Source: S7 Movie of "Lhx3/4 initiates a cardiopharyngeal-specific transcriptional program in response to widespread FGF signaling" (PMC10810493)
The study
The authors work on embryos of the tunicate Ciona robusta, a simple chordate in which FGF signalling induces several different lineages. They test whether the homeobox transcription factor Lhx3/4 helps set which lineage response cells make, by removing it from heart progenitors or by expressing it in another FGF-dependent lineage, the anterior neural plate.

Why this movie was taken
It is one of three example movies of experimental embryos, to be compared with controls carrying Dmrt>GFP alone. The embryo was electroporated with Dmrt>GFP, which labels anterior neural plate lineage cells (shown here in greyscale), and Dmrt>Lhx3/4, which expresses Lhx3/4 in the same lineage. Single panel, live confocal Z-stacks (20x), dorsal side up, anterior to the left. The paper gives a start at Stages 15–16 (about 7 h after fertilization), an end at Stage 25 (early larva) and 20-min intervals; the file has only 11 frames, so the real time between them is uncertain. No clock or scale bar is visible.

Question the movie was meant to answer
How do the labelled cells behave, and how are they arranged, as an embryo expressing Lhx3/4 in them develops?

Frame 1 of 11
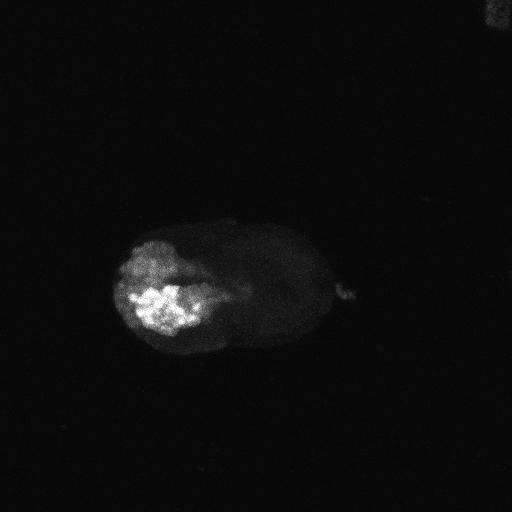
The anterior neural plate of this *Ciona* embryo is an epithelial sheet at the front of the dorsal surface. In normal development it folds into the anterior brain (the sensory vesicle), and its front border supplies the palps and the oral siphon primordium (PMC6820760). FGF signals help induce and subdivide it, but the same pathway induces heart progenitors elsewhere, so the response must depend on which transcription factors a cell already holds. Here the Dmrt enhancer drives Lhx3/4 in this lineage, to test whether that factor changes how the cells respond and behave.

The embryo is still a compact oval with only a slight waist between the future trunk and tail, fitting a neurula to early tailbud. Dmrt>GFP cells sit at the anterior end, as expected for the lineage, in one horseshoe: a dimmer band joins the two sides at the front, and both taper backward around an unlabelled midline slit, possibly the unclosed neural groove. One side is far brighter, probably because electroporated plasmid was inherited unevenly; Lhx3/4 dose may differ likewise, though GFP does not report it directly. The bright cells look rounded and knobbly, but remain clustered. Control embryos carrying Dmrt>GFP alone also begin with a beaded group notched at its rear midline, so neither the texture nor the gap is by itself a sign of Lhx3/4.

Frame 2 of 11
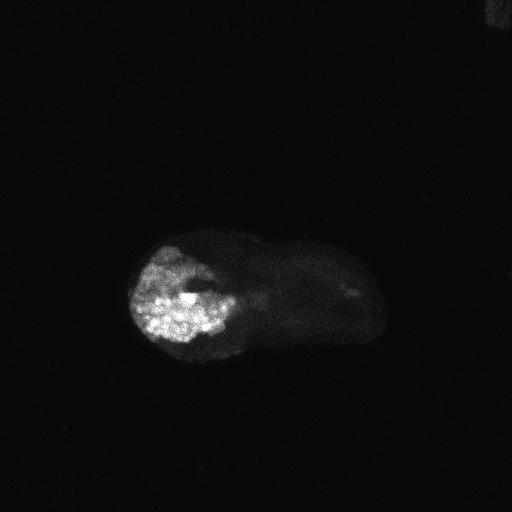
The embryo is entering tailbud elongation: the rear half has lengthened and narrowed while the trunk has kept about the same width, so trunk and tail are now distinct. In *Ciona* this is driven largely by notochord cells intercalating into a single row, with tail muscle and epidermis elongating around them. None of those tissues is labelled here, so Lhx3/4 in the anterior neural lineage has not visibly blocked axial extension.

The Dmrt>GFP cells stay in the head and do not lengthen with the tail. More of them on the strongly labelled side are now bright, including cells toward the anterior margin and at the rear tip, probably because GFP is accumulating. The finer bright grain could reflect division into smaller cells, but individual divisions cannot be followed. The midline gap has become shorter and blunter rather than sealing, which could mean delayed neural closure or simply unlabelled cells there. On the weaker side, a rounded bulge stands out laterally but remains attached.

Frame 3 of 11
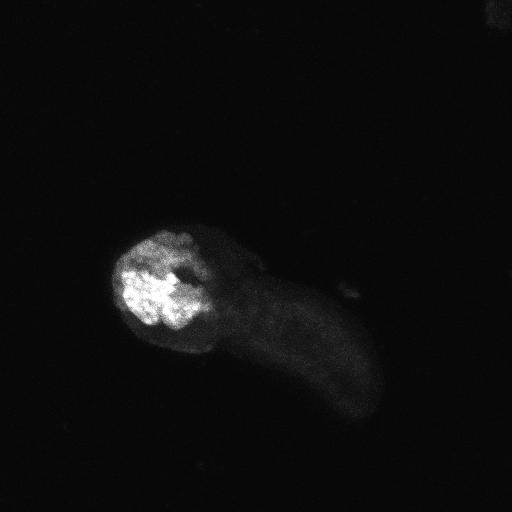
The embryo has moved further into the tailbud stage: the tail is longer and narrower, a clear neck separates it from the rounder trunk, and it now curves to one side. *Ciona* tails normally bend ventrally at this stage, so a sideways curve in a dorsal view probably means that the embryo has rolled somewhat. Some of the change in the head may therefore be a change in viewing angle.

The Dmrt>GFP population remains one cohesive group in the head. On the strongly labelled side, a lateral notch now separates an anterior lobe from a posterior one. This could be an early subdivision into palp or epidermal and brain territories, or simply tissue folding; GFP marks lineage, not fate. Brighter signal fits continued reporter accumulation. On the weaker side, the single bulge has given way to smaller lateral bumps, still attached. The dark midline gap persists, so it may be unlabelled posterior brain cells or a lumen as readily as an unclosed groove. No cells have visibly left the group.

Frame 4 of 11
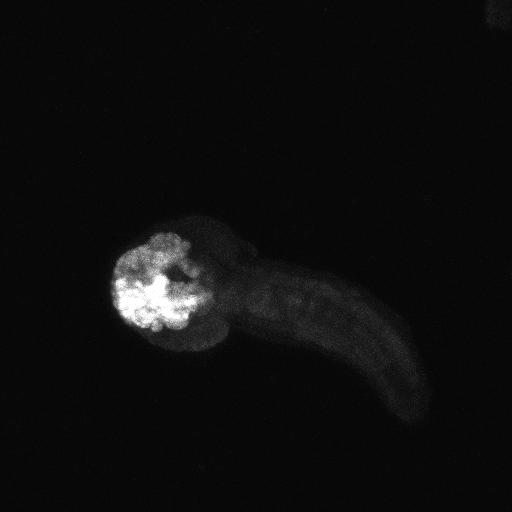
Single labelled cells or blebs now bulge from the edge of the anterior group, while the group as a whole keeps its compact, scalloped outline. On the weaker side, the lateral bumps have become a domed lobe with a small round cell or bleb at its rear, and a short arm of cells beside the gap is now more distinct. A similar small knob projects laterally from the strongly labelled side. Reduced epithelial adhesion or polarity could produce this, possibly through Lhx3/4, but division, blebbing or a changed view could too, and in one control the rear edge of the labelled group is scalloped by rounded cells as well. Nothing has clearly detached.

The single notch on the bright side has broken up into smaller indentations, so it was probably not a stable boundary between palp and brain territories. Bright cells now reach the front margin, while the unlabelled rear trunk bulges on both sides. The gap persists. Meanwhile the tail keeps lengthening, by nearly a fifth of the embryo's length in this interval, with a faint lengthwise banding that probably reflects notochord flanked by muscle, so axial morphogenesis continues.

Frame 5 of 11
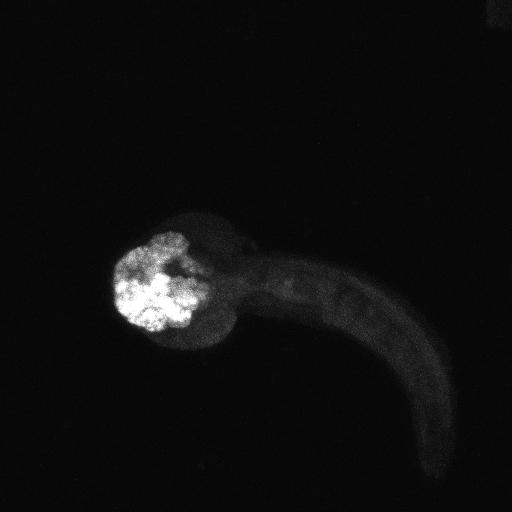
The labelled head cells are holding together and rearranging locally rather than dispersing. The small knobs on both sides have been drawn back into smoother lobes or turned out of view, so the earlier suggestion of weakened adhesion loses support; blebs or dividing cells that rounded up briefly would fit better.

Beside the midline gap, the short arm on the weaker side has lengthened backward and tapers toward the neck. On the strong side, the pointed rear streak has become a blunter cluster of small rounded units. The two sides now flank a narrow slit running back from the gap. This could be labelled brain precursors lining up along the midline, or still a failure to meet there; GFP cannot tell which.

The tail has lengthened, thinned and curved further, and the neck is narrower behind the rounded, unlabelled rear trunk. Notochord-driven extension probably continues, so the embryo remains healthy enough to develop while its anterior lineage stays clustered.

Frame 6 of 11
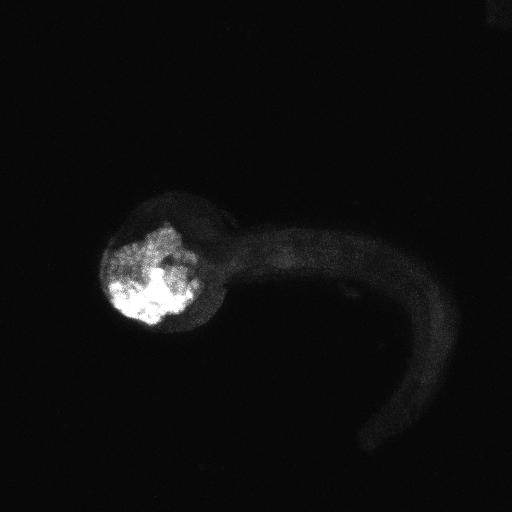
The trunk is rounding up, and the labelled cells are drawing inward: most now lie inside its outline rather than forming its front edge. The lateral lobe on the weaker side, which had nearly reached the flank, has withdrawn, so the unlabelled tissue beside it is about twice as wide. In front of these cells lies a thin layer of faint but distinct signal. It could be Dmrt-lineage surface epithelium, epidermal or palp-forming, covering neural tissue as it internalises, though scattered light could contribute. A roll of the embryo could give the same view, and the tail, now bent into a hook, makes some change of angle likely.

The dark gap has shrunk to a small pocket. The weaker-side arm no longer tapers toward the neck but forms a short, blunt lobe at the pocket's rear edge, so it was probably not a stable backward extension. Partial midline closure or an enclosed lumen now fits better than a persistently open groove, though neither is proven. The weaker lateral lobe keeps one pointed corner, and small rounded cells stud the rear edge, but all remain attached. The Lhx3/4-expressing lineage is thus changing shape as a cohesive group, with no sign of dispersal.

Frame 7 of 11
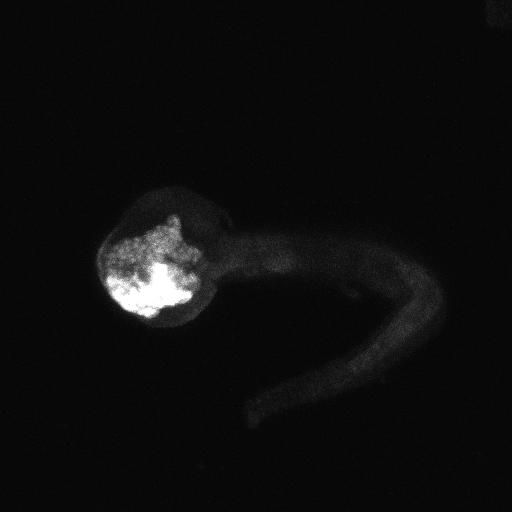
The labelled cells on the weaker side now bear a narrow, blunt projection on the lateral lobe, surrounded by unlabelled trunk tissue. It arises from the point seen one frame earlier, so it has outlasted the earlier transient knobs and is less easily explained as a brief bleb. Its end has filled out, but it lies hardly deeper in the trunk than before, and no farther out than the whole lobe reached before it drew back. A cell or small group left behind or held by neighbouring tissue as the lobe withdraws therefore fits at least as well as active protrusion. In the heart lineage, FGF-induced progenitors do migrate (PMC5809146), so Lhx3/4 could favour migration, but this frame does not show it. The projection is still attached.

The midline pocket has narrowed to a slit, favouring tissue closing around it, though a small roll could also flatten it. On the strong side, the beaded rear edge has smoothed into a pointed lobe, so its rounded units were not detaching cells.

The tail is longer and now bends sharply, its tip pointing back toward the head. Continued notochord extension probably explains the length; early muscle contraction could add to the bend.

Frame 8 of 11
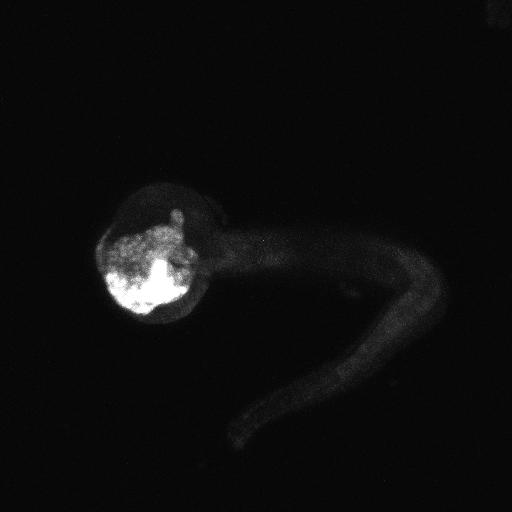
The labelled cells on the weaker side leave their projection standing freer as the lobe beside it draws in: the slender part has grown from about 7% to 11% of the trunk's width and now ends in a rounded knob on a narrower neck. The tip itself has barely moved deeper into the trunk. This looks like one cell, or very few, partly separating from the group while staying connected. Its persistence makes a brief bleb less likely, but neighbours retracting around an anchored cell explain it as well as migration does. A cell being extruded or pinched off by trunk folding remains possible, and one such cell cannot show that Lhx3/4 is responsible.

Behind it, small labelled cells now curve around the rear of the midline slit, which fits brain tissue enclosing a small lumen better than an open groove. The faintly labelled layer along the front of the head is now set off more clearly from the cells behind it, as expected for surface epithelium over internal tissue. The rest of the lineage stays cohesive, and the tail has lengthened slightly while keeping its sharp bend.

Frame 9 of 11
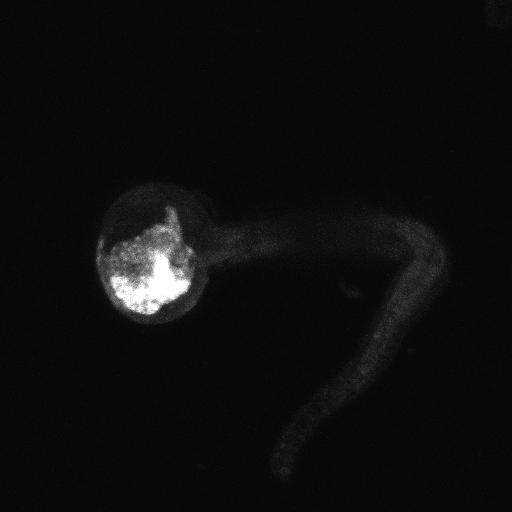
The labelled cells on the weaker side have reshaped their projection rather than shed it: the rounded knob on a neck has become a tapered spike, about as long as before and hardly deeper in the trunk. This weakens the earlier idea of a cell pinching off or being extruded. A cell stretching while anchored to its neighbours fits better, although passive stretching between tissues is possible, and a link to Lhx3/4 remains a guess.

On the strong side, cells that reached the head margin now sit inside a continuous dim rim, probably epidermis, so the Dmrt lineage looks more internal on both sides. A small roll of the embryo could contribute. The midline slit has become a less distinct dark patch among labelled cells, consistent with further closure or a small lumen turning out of view.

The tail is still lengthening, by about 4% of the embryo's length, and it has opened its bend slightly, its tip swinging away from the head. Straightening growth or a muscle twitch could explain the swing. The stretch near the trunk is blurred, so part of the tail has probably left the imaged depth. The rest of the lineage remains cohesive.

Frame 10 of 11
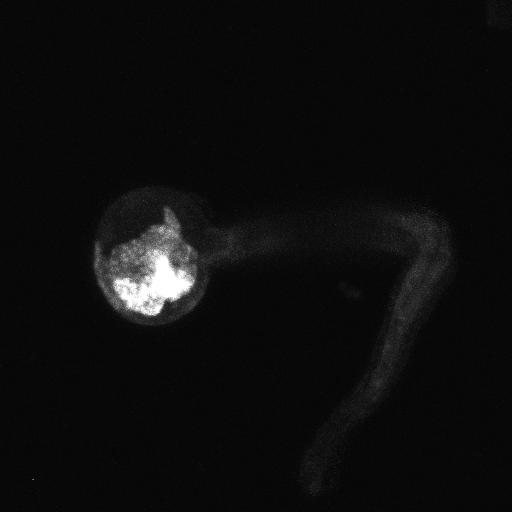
The labelled cells on the weaker side keep their spike almost unchanged: it has the same length and reaches about as far into the trunk as before, but its blunt tip has sharpened. Cells moving out should have carried the tip further or separated, so anchored cells changing shape fit better than migration, although one interval could be a pause.

On the strong side, the cells have pulled further inside the dim rim, most clearly at the front, where a dimly labelled zone now separates the bright cells from the head margin. A deeper notch divides the lateral lobe from the rear one. Continued folding and internalisation of brain tissue could explain both, but earlier notches here did not last. The total labelled signal has hardly changed, so nothing suggests that labelled cells are being lost.

The tail has opened a little further in the same direction and is still lengthening, by about 3% of the embryo's length, more slowly than in the early tailbud. A second small swing the same way favours gradual straightening over the twitch suggested earlier. The lineage remains a single cohesive group.

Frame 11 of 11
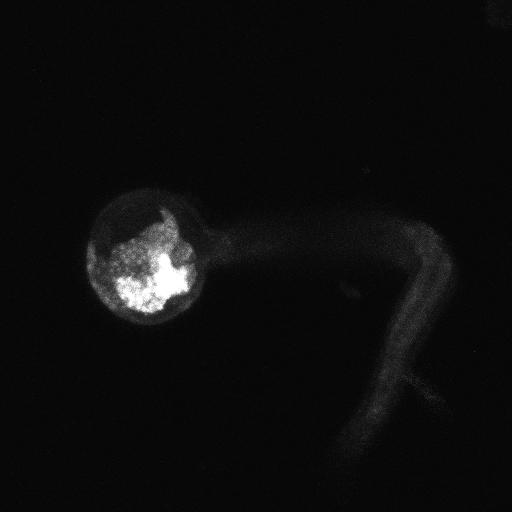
The labelled cells are still reshaping without dispersing. On the weaker side, the spike has thickened at its base and its tip now hooks forward, but it reaches no further into the trunk, which favours anchored cells bending or stretching over sustained migration. On the strong side, the bright cells have drawn back further from the front margin.

At the rear of the group, a rounded labelled cell or small cluster is now set off by narrow clefts but still touches its neighbours. Brain tissue folding or a cell rounding up could produce this. The anterior rim looks thicker and brighter, supporting Dmrt-lineage surface epithelium there, though a slight roll could expose both features. The strong-side notch has become shallower, so it was not a deepening fold.

The tail's end fades and a faint streak branches from its side, possibly because it moved during the scan, although a change of depth or drifting material could look similar; a twitch is therefore plausible again. *Ciona* motor neurons start spontaneous activity at the mid to late tailbud stages (PMC9880257). The lineage ends as one irregular, mostly internal cluster behind a faint rim. Controls with Dmrt>GFP alone instead end with a hollow, curved brain region joined to a strongly labelled front that protrudes as palp-like points, so this arrangement is abnormal, although those movies run for more frames and show the head from other angles.

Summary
In *Ciona*, the anterior neural plate and its border normally form the front of the brain, the palps and the oral siphon primordium, using FGF signals that cells interpret through their own transcription factors. Here Lhx3/4 is added to that lineage, which Dmrt>GFP marks. Real times are uncertain: the paper's start is about 7 h after fertilization, and 11 frames at 20 min would span only about 3.3 h, probably too short to reach Stage 25. The controls form palp-like points within 13–15 frames, so the true interval may be longer.

In frame 1 the labelled cells form one horseshoe, joined at the front and much brighter on one side. Through frames 2–5 the tail extends fastest, probably by notochord intercalation, while these cells stay in the head. In frame 6 the group draws inward, consistent with brain internalisation, the midline gap shrinks and a faintly labelled anterior rim appears. A point left on the weaker side becomes a slender projection by frame 8, mainly as the lobe beside it withdraws; its tip hardly advances. In frames 9–11 the brighter side also pulls back from the front margin. The tail keeps lengthening more slowly to frame 10, bends sharply, then partly opens.

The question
The movie answers the descriptive question. The Lhx3/4-expressing cells stay together in the head, change from a horseshoe (frame 1) to a compact lobed group (frame 4), and end as an irregular, mostly internal cluster behind a faint rim (frames 9–11). One projection persists but remains attached, so I saw no clear dispersal or sustained migration. Beside the two Dmrt>GFP controls, this is abnormal: their labelled cells close the midline cleft by the third and sixth frames, separate into a rear brain mass and a continuous front, and end with a curved, hollow brain region and protruding palp-like points. Here the gap is still visible in frame 6 with a long tail, and no such separation is clear. The other two Lhx3/4 embryos also lack protruding palps, but their shapes differ (one compact, one an open crescent). Views and durations differ, depth and saturated signal hide individual cells, and GFP shows lineage rather than fate, so the movies cannot show whether the FGF response changed.

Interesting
1. The head ends smooth and nearly round, with no protruding palps (frames 9 and 11), whereas both controls end with labelled points at the front. Lhx3/4 may divert palp precursors or stop them elongating, or this embryo may be younger or turned away. I am fairly sure of the difference and unsure of the cause. Palp and brain markers in stage-matched embryos, including side views, would test this.

2. The projection arises from the weakly labelled side and stands out as the lobe beside it retreats, lying no farther out than that lobe did in frame 5. It could be a cell anchored to trunk tissue and left behind, or an active protrusion, perhaps at a favourable Lhx3/4 dose. Its presence is clear, but the mechanism and any dose effect are guesses. Membrane and actin reporters, tagged Lhx3/4 and many embryos, with FGF receptor inhibition, would separate these.

3. The tail's faded end and side streak in frame 11 suggest movement during scanning. The motor system may therefore be starting to work despite the irregular head, as *Ciona* motor neurons become active at Stages 22–24 (PMC9880257), though this is weak evidence. Fast imaging of tail muscle calcium and movement, compared with controls, would test it.

